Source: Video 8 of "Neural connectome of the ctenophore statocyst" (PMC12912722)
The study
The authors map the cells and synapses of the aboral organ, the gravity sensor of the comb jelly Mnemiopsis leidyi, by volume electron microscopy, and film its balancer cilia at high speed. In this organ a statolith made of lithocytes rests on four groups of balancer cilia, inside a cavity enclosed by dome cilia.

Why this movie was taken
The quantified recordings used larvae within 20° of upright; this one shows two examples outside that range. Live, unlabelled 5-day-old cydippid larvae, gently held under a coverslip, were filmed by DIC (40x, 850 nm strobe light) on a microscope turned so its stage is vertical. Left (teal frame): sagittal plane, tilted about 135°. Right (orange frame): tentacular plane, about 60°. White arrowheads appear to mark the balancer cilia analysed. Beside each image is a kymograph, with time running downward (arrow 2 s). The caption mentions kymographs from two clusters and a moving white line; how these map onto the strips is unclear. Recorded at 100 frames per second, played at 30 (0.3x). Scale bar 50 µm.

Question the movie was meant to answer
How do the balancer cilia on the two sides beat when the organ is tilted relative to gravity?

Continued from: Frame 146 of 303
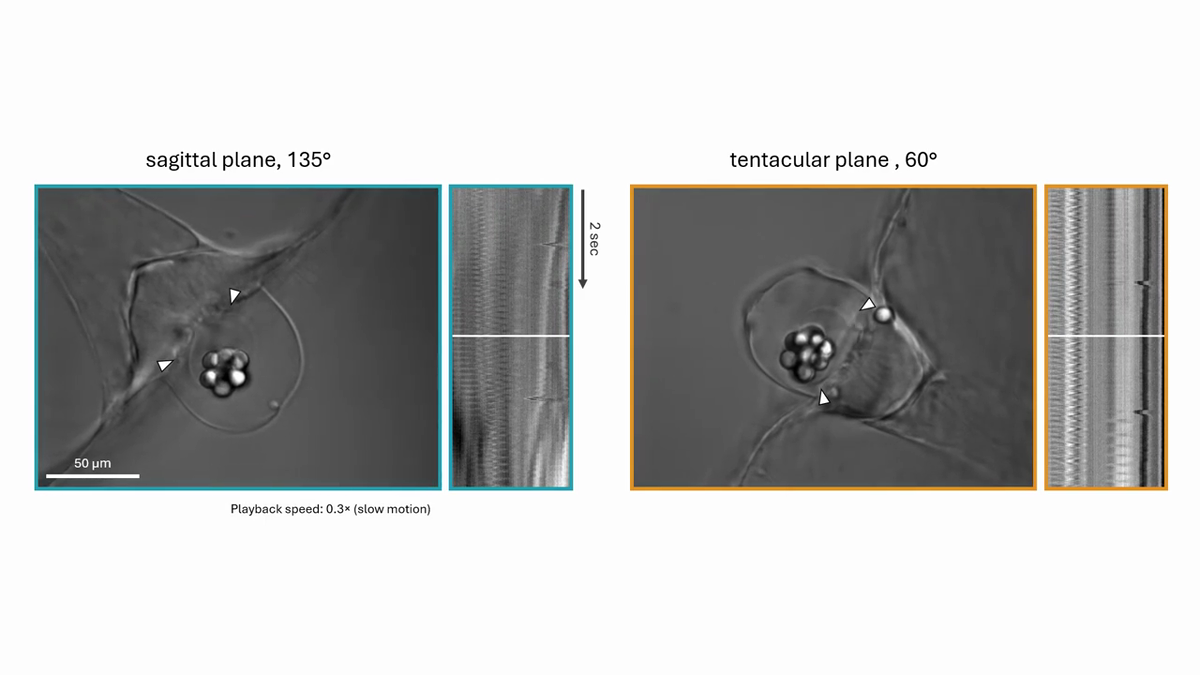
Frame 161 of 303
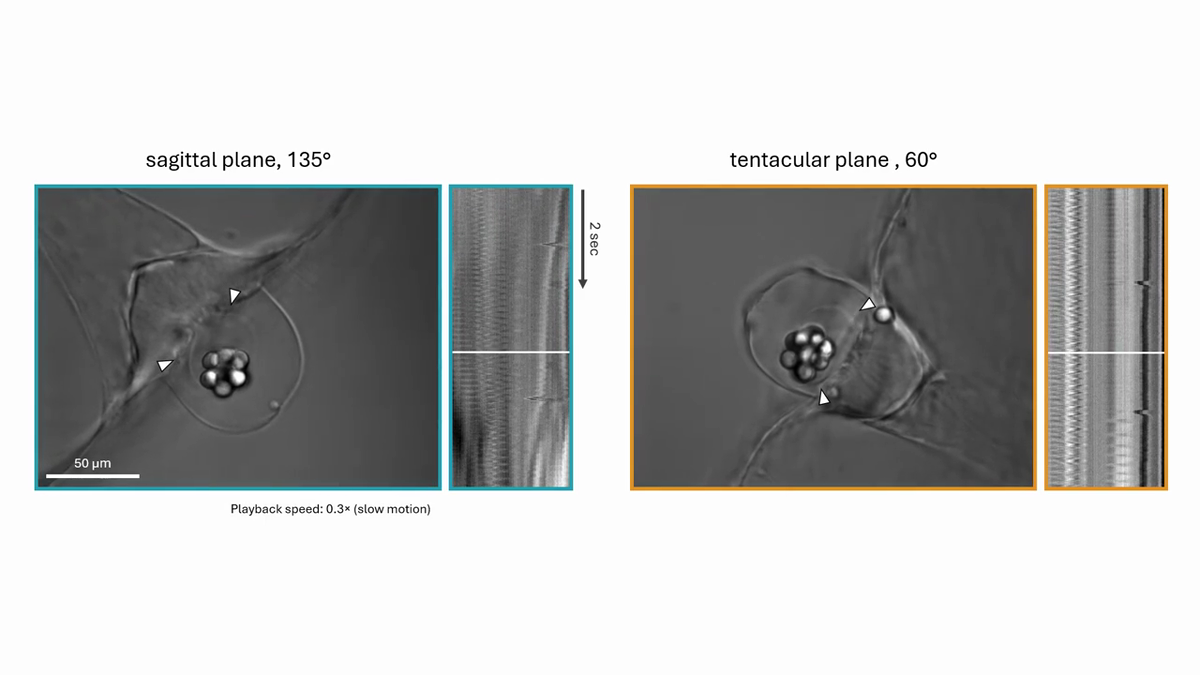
Neither organ visibly changed over this roughly 0.3 s: in both larvae the upper balancers keep beating regularly while the lower ones stay still. The lithocyte clusters stay in place within their domes, so the load on the balancers is probably unchanged too.

The lower groups have now been still for about 2.1 s since the stroke in the 135° larva and 1.3 s in the 60° larva. The next deflections in the kymographs lie roughly a second ahead, so any excitation that triggers them would have to arise afresh, or build slowly without visible movement. A slow drift of membrane potential toward threshold and sporadic synaptic input would look the same here. The aboral nerve net is a candidate source, because it synapses on balancer cells and is thought to coordinate their arrests and re-beats (PMC13482580). An input confined to the lower group would need regional rather than organ-wide activity of that net.

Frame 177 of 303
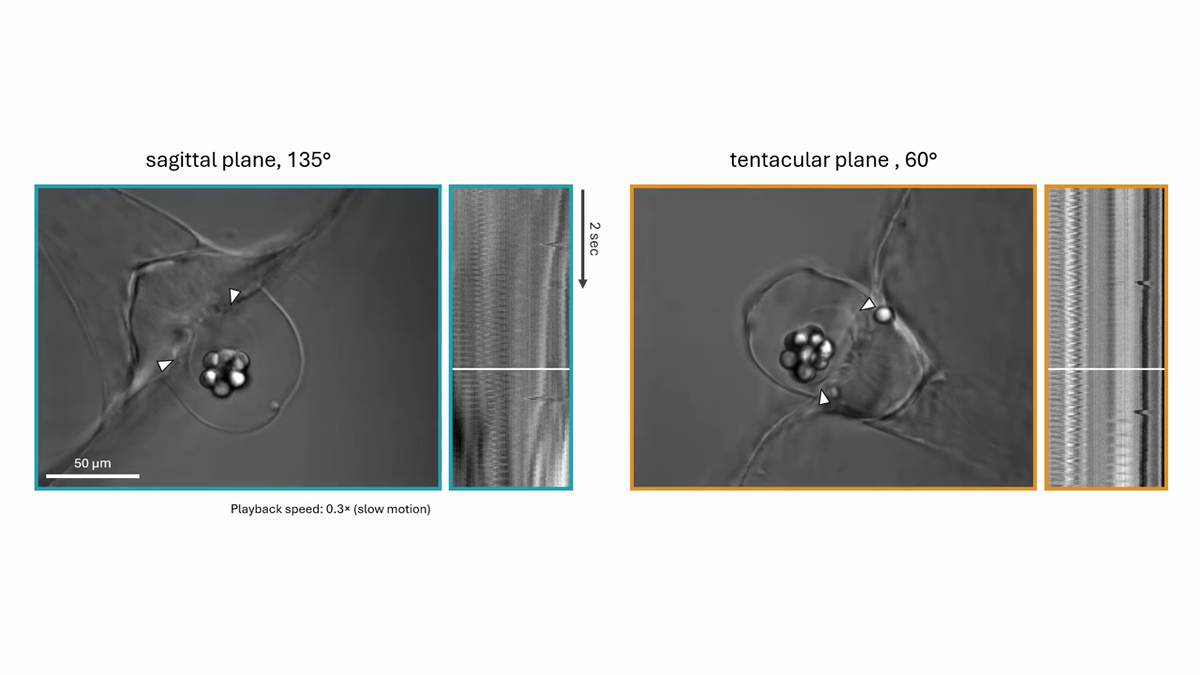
The uneven state persists in both larvae over this roughly 0.3 s: the upper balancers keep up their regular beat while the lower ones make no stroke. The lower groups have now been still for about 2.5 s in the 135° larva and 1.7 s in the 60° larva.

In the 135° larva, the straighter trace leans gradually to one side instead of running exactly parallel to the time axis. This is probably drift of the whole animal, because statolith, dome and body have moved together by about 6 µm since the start, while the lower cilia keep the same curve beside the statolith. The cluster stays within about half a micrometre of its starting place relative to dome and body, so there is no good evidence that load on the balancers is changing. The upper group's rhythm shows no obvious change either.

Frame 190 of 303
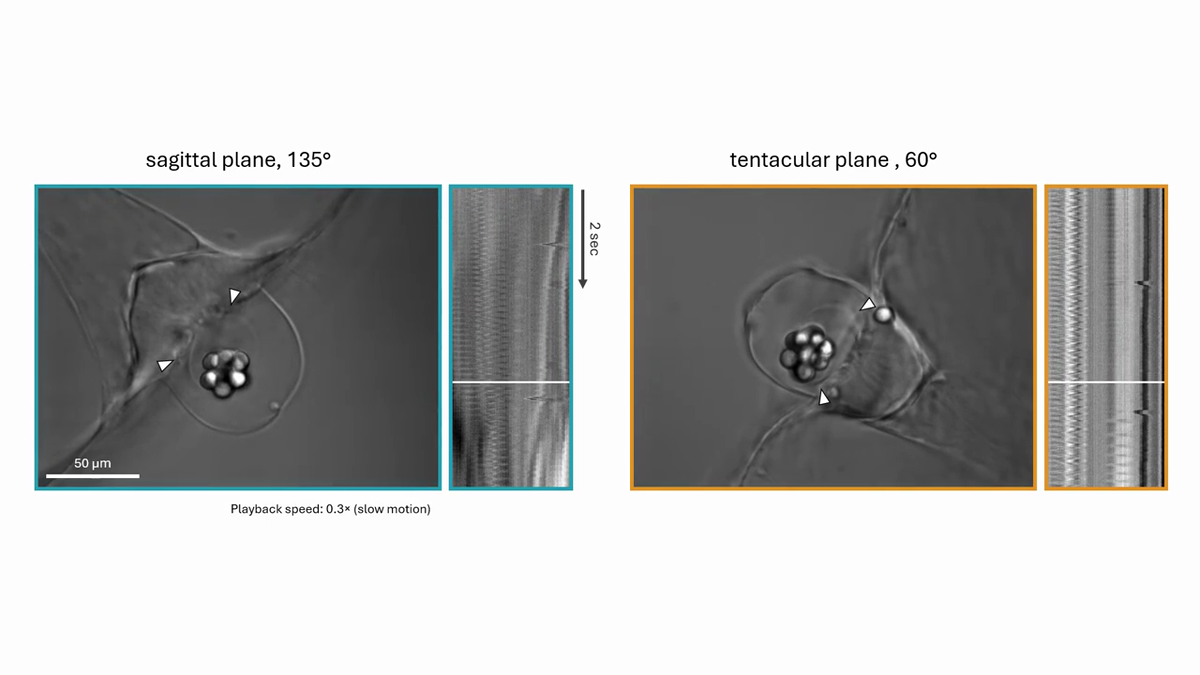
Neither organ visibly changed its activity over this roughly 0.3 s. In both larvae the upper balancers keep their regular beat, while the lower ones make no stroke and have now been still for about 2.7 s in the 135° larva and 2 s in the 60° larva.

The lithocyte clusters stay in place within their domes, so no visible change in load precedes the event the kymograph shows is due next in the 135° larva. Its trigger is therefore probably small, or arises in the balancer cells or their neural input, though the movie cannot tell these apart. The slow lean of the straighter trace in that larva continues with the drift of the whole animal, without any loss of rhythm in the upper group.

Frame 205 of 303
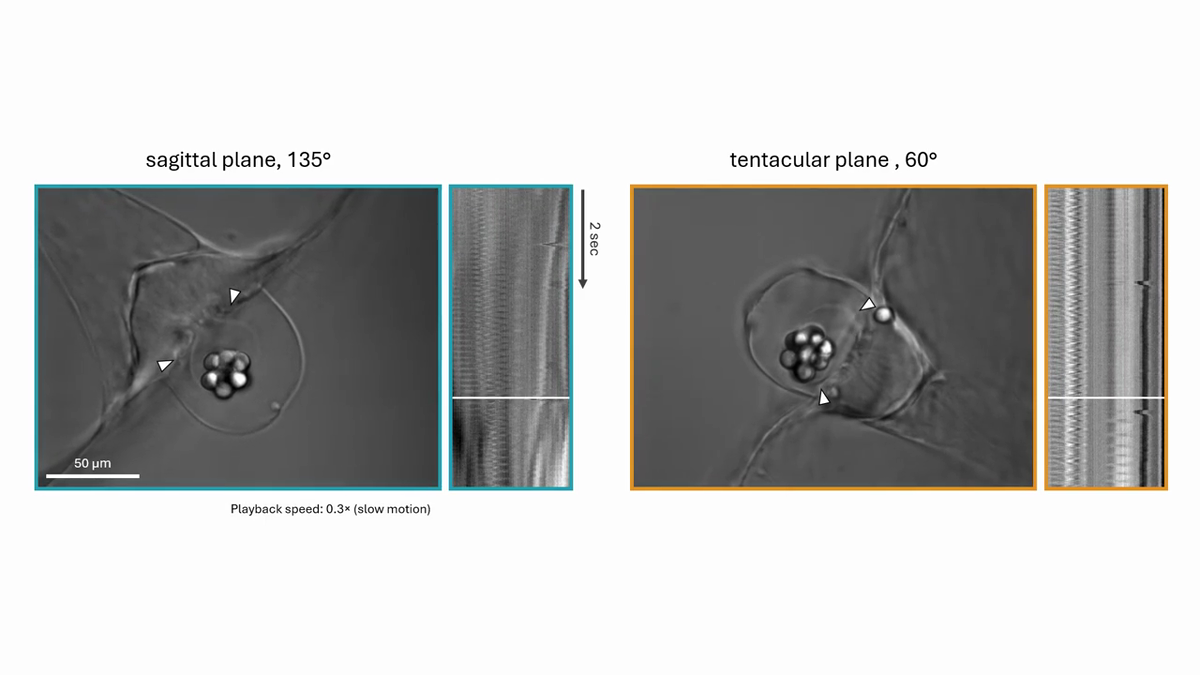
Both organs remain in their uneven state at the end of this roughly 0.3 s. In the 135° larva, the lower balancers still hold their resting curve after about 3 s without a stroke, and the upper cilia beat on at about nine cycles per second. The cursor has just reached the second brief deflection, but it runs about 0.1 s ahead of the images here, and no bending is visible yet beside the lower arrowhead.

The lithocyte cluster moves by about half a micrometre together with dome and body, so the animal is still drifting and no change in load announces the coming event. Any build-up toward it must be electrical or chemical, or too small to see.

In the 60° larva, the upper cilia continue at their two rates and the lower ones stay still, about 2.2 s after their stroke.

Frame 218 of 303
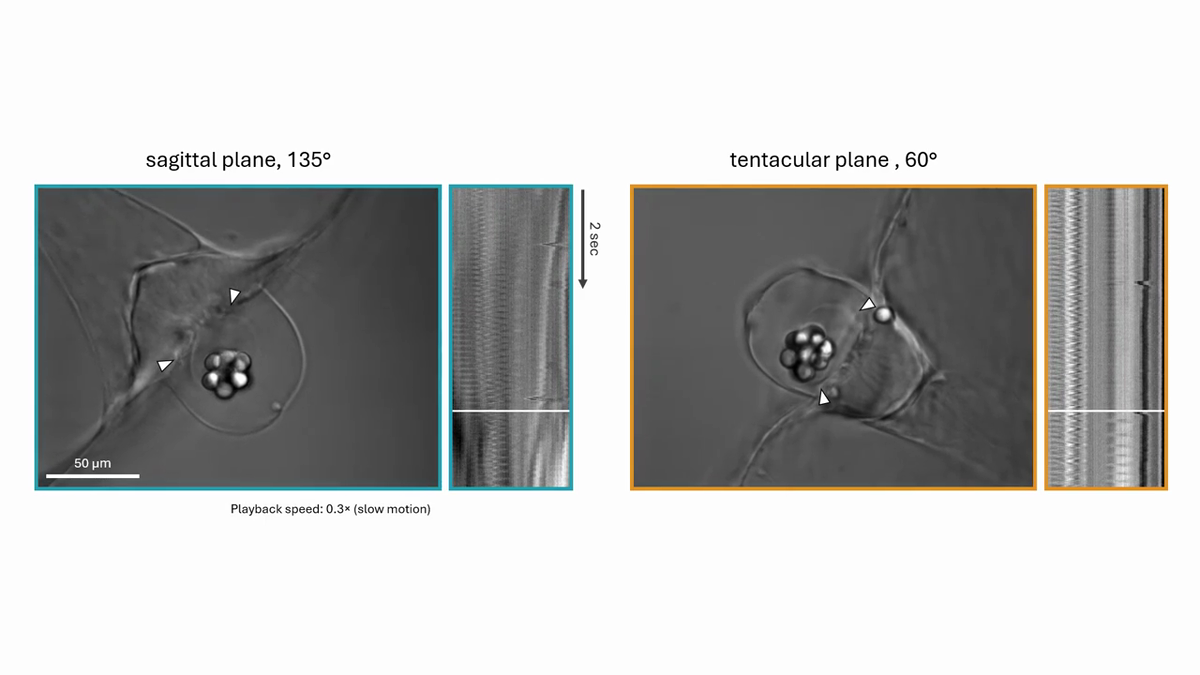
In the 135° larva, the lower balancer group makes its second isolated stroke and falls still again within this roughly 0.3 s. The bundle beside the lower arrowhead bends sharply near its base, as it did about 3.1 s earlier, and returns to its resting curve in about 0.1 s, while the upper cilia keep their rhythm. The repeat of the same movement at the same place makes a chance disturbance unlikely. Both events show one excursion and then rest, which fits cilia that can complete a cycle but lack the sustained drive for rhythmic beating.

The lithocyte cluster moves only with the slow drift of the whole animal, so neither the trigger nor the stroke involves a large change in load.

In the 60° larva, the upper cilia beat on and the lower ones are still at rest, although the leading cursor has just reached the second deflection. One interval in this animal cannot reveal a pacemaker.

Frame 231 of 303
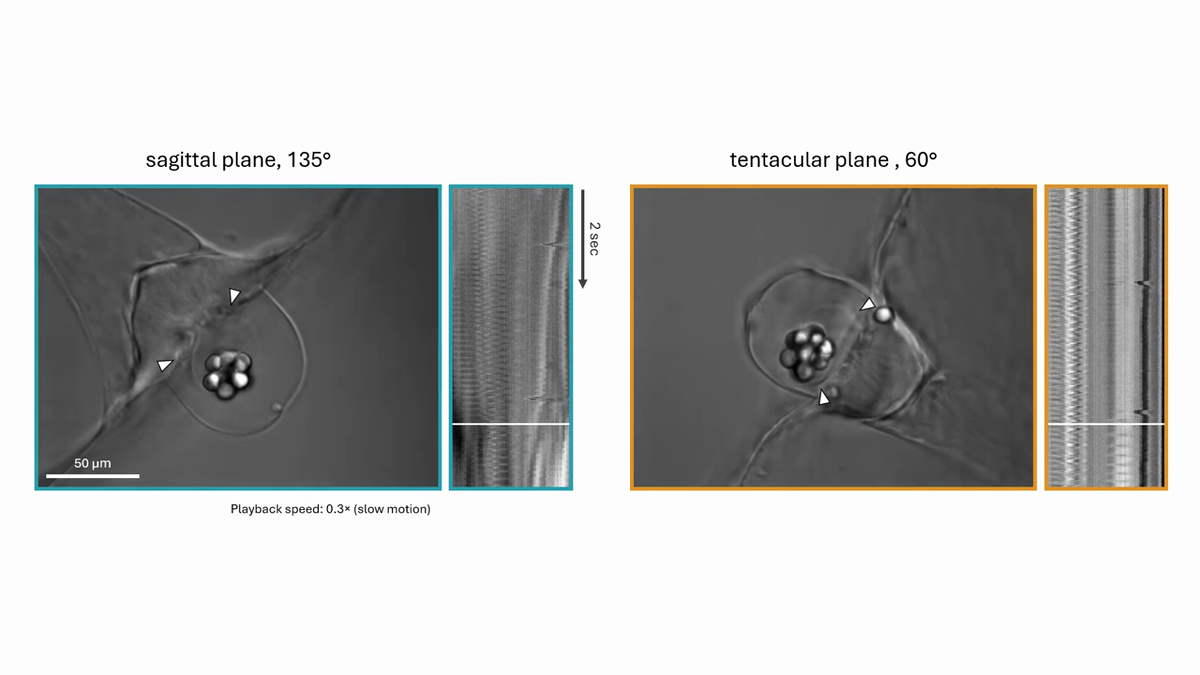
In the 60° larva, the lower balancer group makes its second isolated stroke, about 2.6 s after the first. Its cilia swing out from under the statolith and return in about 0.1 s, in the same way as before, and the upper cilia keep beating. Both animals have now shown two such single strokes by the lower group, so these cilia probably recover quickly to a subthreshold state after each excitation. The lithocyte cluster is nudged by about a quarter of a micrometre during this stroke, more than in an ordinary cycle.

In the 135° larva, the lower group has been still for about 0.3 s since its own second stroke, and the upper group beats on. The animal as a whole drifts by about 0.6 µm. A change of contrast in this part of its kymograph probably records tissue moving across the sampled line, and does not show a change in beating.

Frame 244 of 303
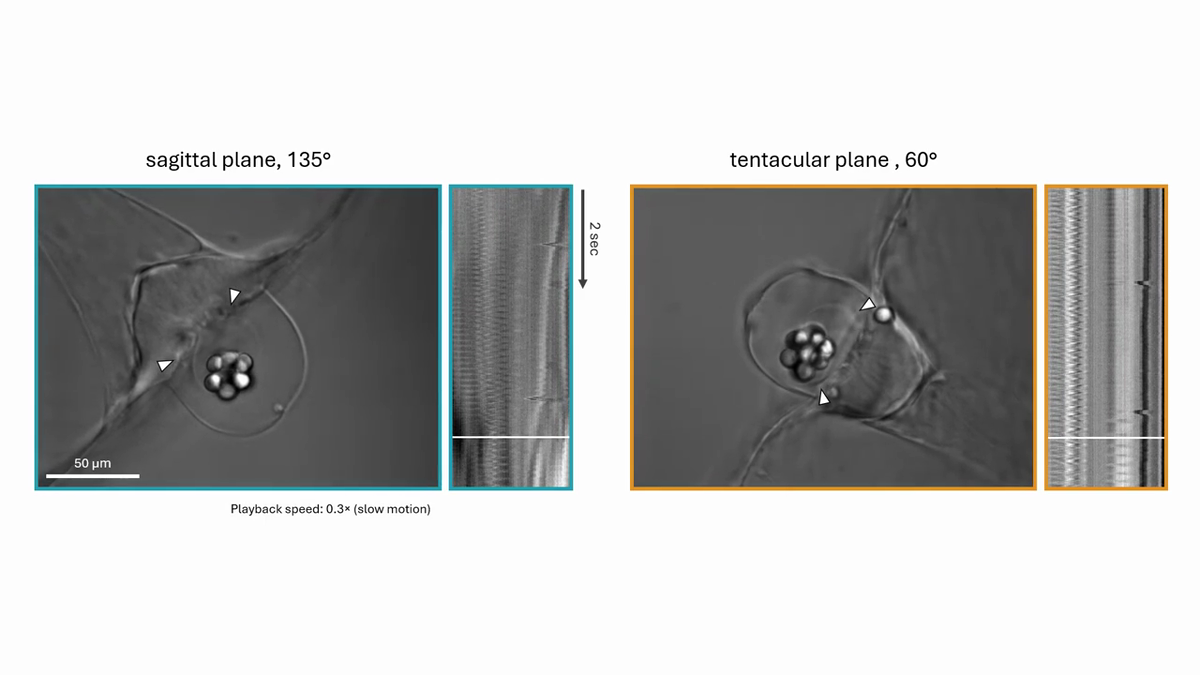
In the 60° larva, the lithocyte cluster starts to creep just after the lower group's second stroke. Over this roughly 0.3 s it moves about 0.2 µm upward, away from the lower arrowhead, while the floor behind it stays put. A dark flicker also appears near its floor-facing edge, separate from where the lower cilia made their stroke. Other balancers may be stirring there, or the statolith's own edge may be rocking. The cilia beside the lower arrowhead make no further full stroke.

The upper cilia beat on at about 9.5 and 7 cycles per second. This is a small change in how the statolith sits, not a visible redistribution of load.

In the 135° larva, the uneven state is unchanged: the upper group beats, the lower group stays still about 0.6 s after its second stroke, and the cluster moves only with the drifting dome and body.

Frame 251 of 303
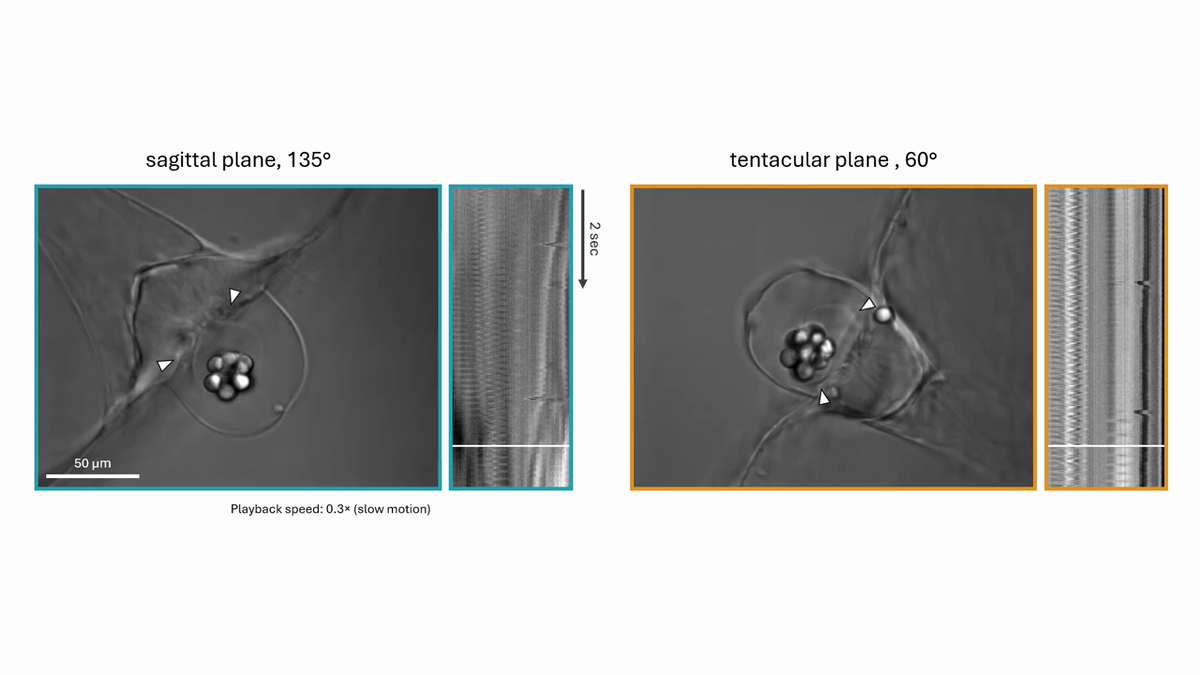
In the 60° larva, the flicker at the floor-facing edge of the statolith returns in this roughly 0.15 s, about 0.3 s after the last one. A slow rhythm may be starting there, either in balancers that were quiet until now or as rocking of the statolith's own edge. It lies apart from the lower group's stroke and corresponds to the faint bands in the kymograph. The lithocyte cluster keeps creeping upward by about 0.2 µm. The cilia beside the lower arrowhead make no full stroke, about 0.5 s after their second.

The upper cilia beat on in both larvae. In the 135° larva the lower group stays still, about 0.8 s after its second stroke, and the cluster moves only with the animal's drift, so the load on its balancers is probably unchanged.

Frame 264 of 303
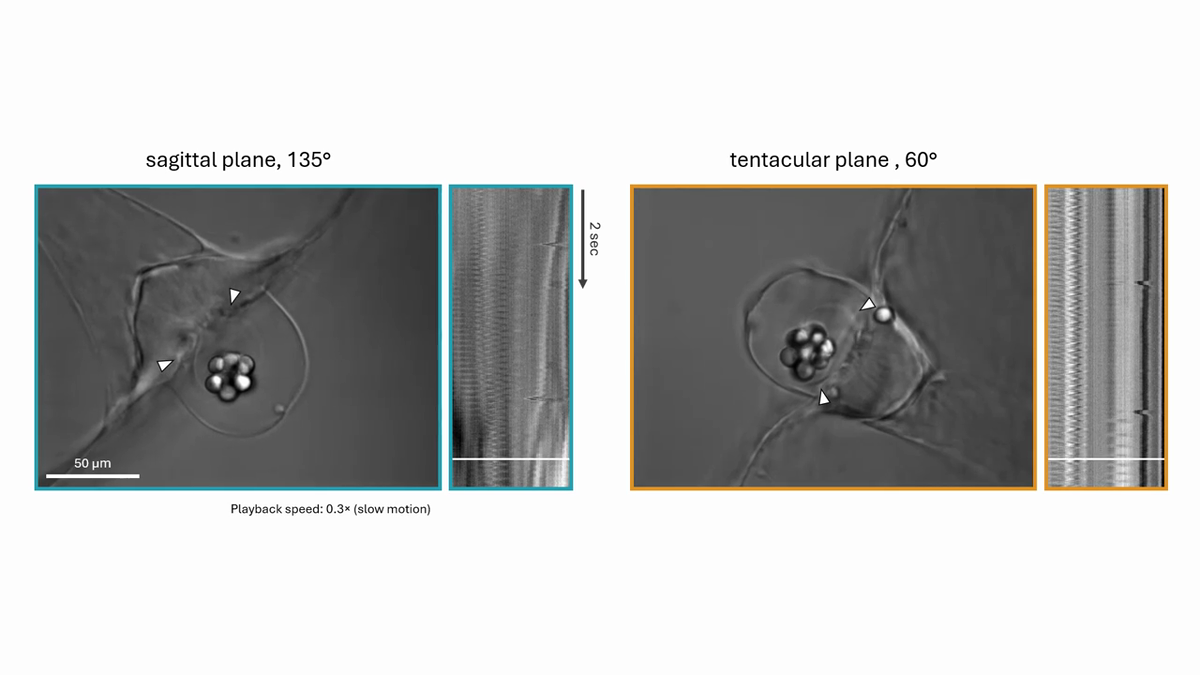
In the 60° larva, the new slow rhythm at the floor-facing edge of the statolith becomes regular, with a further flicker about 0.2 s after the last. The lithocyte cluster itself now rocks slightly at about five cycles per second, which it did not do before, and creeps about 0.3 µm farther up. This could be further balancers beating weakly against the statolith, or the statolith settling into a new position and rocking differently. At the base of the upper cilia, the rhythm that ran at about seven per second has slowed to roughly six, while the faster one continues. The groups therefore still keep separate time.

In the 135° larva, the upper group beats steadily and the lower group has been still for about 1 s since its second stroke. The cluster, dome and body drift together by about 0.8 µm, so nothing suggests rocking by the balancers beyond the organ's shared trembling.

No further deflection remains in either straighter trace, so the record cannot separate a slow pacemaker from sporadic input.

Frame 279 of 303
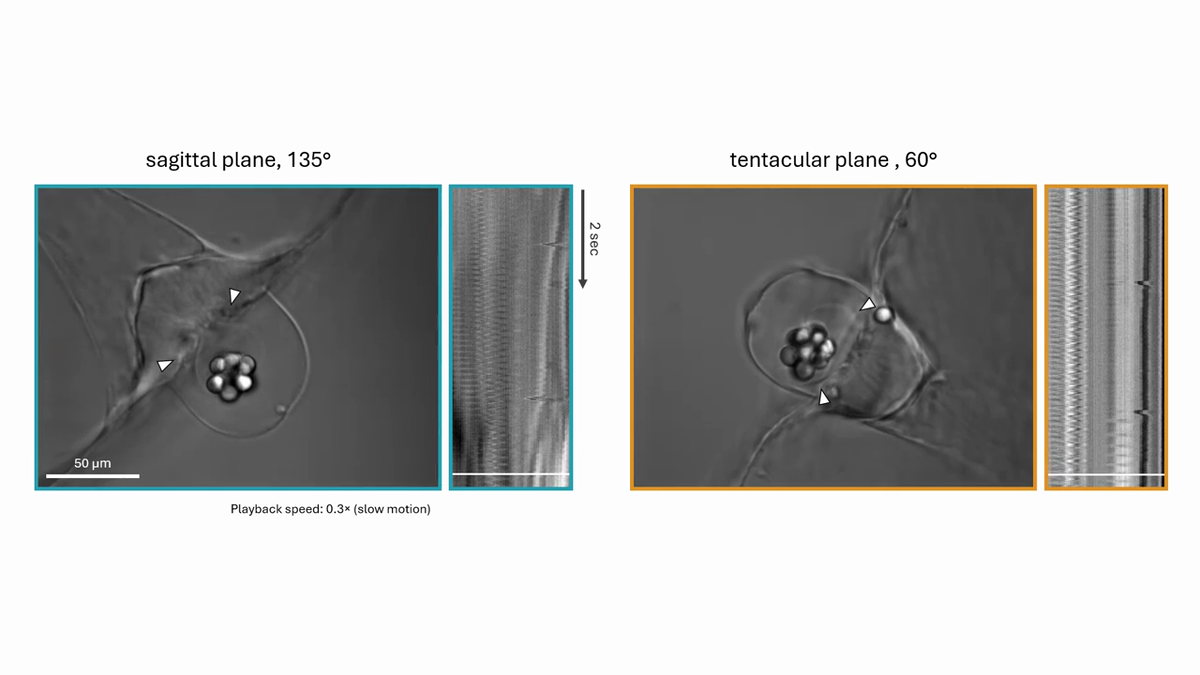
In the 60° larva, the slow rhythm at the floor-facing edge of the statolith quickens to about five cycles per second. Its intervals have shortened from about 0.3 s at first to just under 0.2 s, as would be expected of cilia returning to activity, though rocking of the statolith's edge remains possible. The cilia beside the lower arrowhead make no full stroke, about 1.1 s after their second. The lithocyte cluster has crept a little over a micrometre up from its place before that stroke, and tissue at the lower edge of the dome has shifted in the same direction, so slow deformation of the organ may contribute.

The slower of the two rhythms at the base of the upper cilia has dropped to between five and six cycles per second, while the faster one continues.

In the 135° larva, the upper group beats and the lower group stays still, about 1.3 s after its second stroke. Cluster, dome and body creep together, so this is drift of the animal and not rocking by the active balancers.

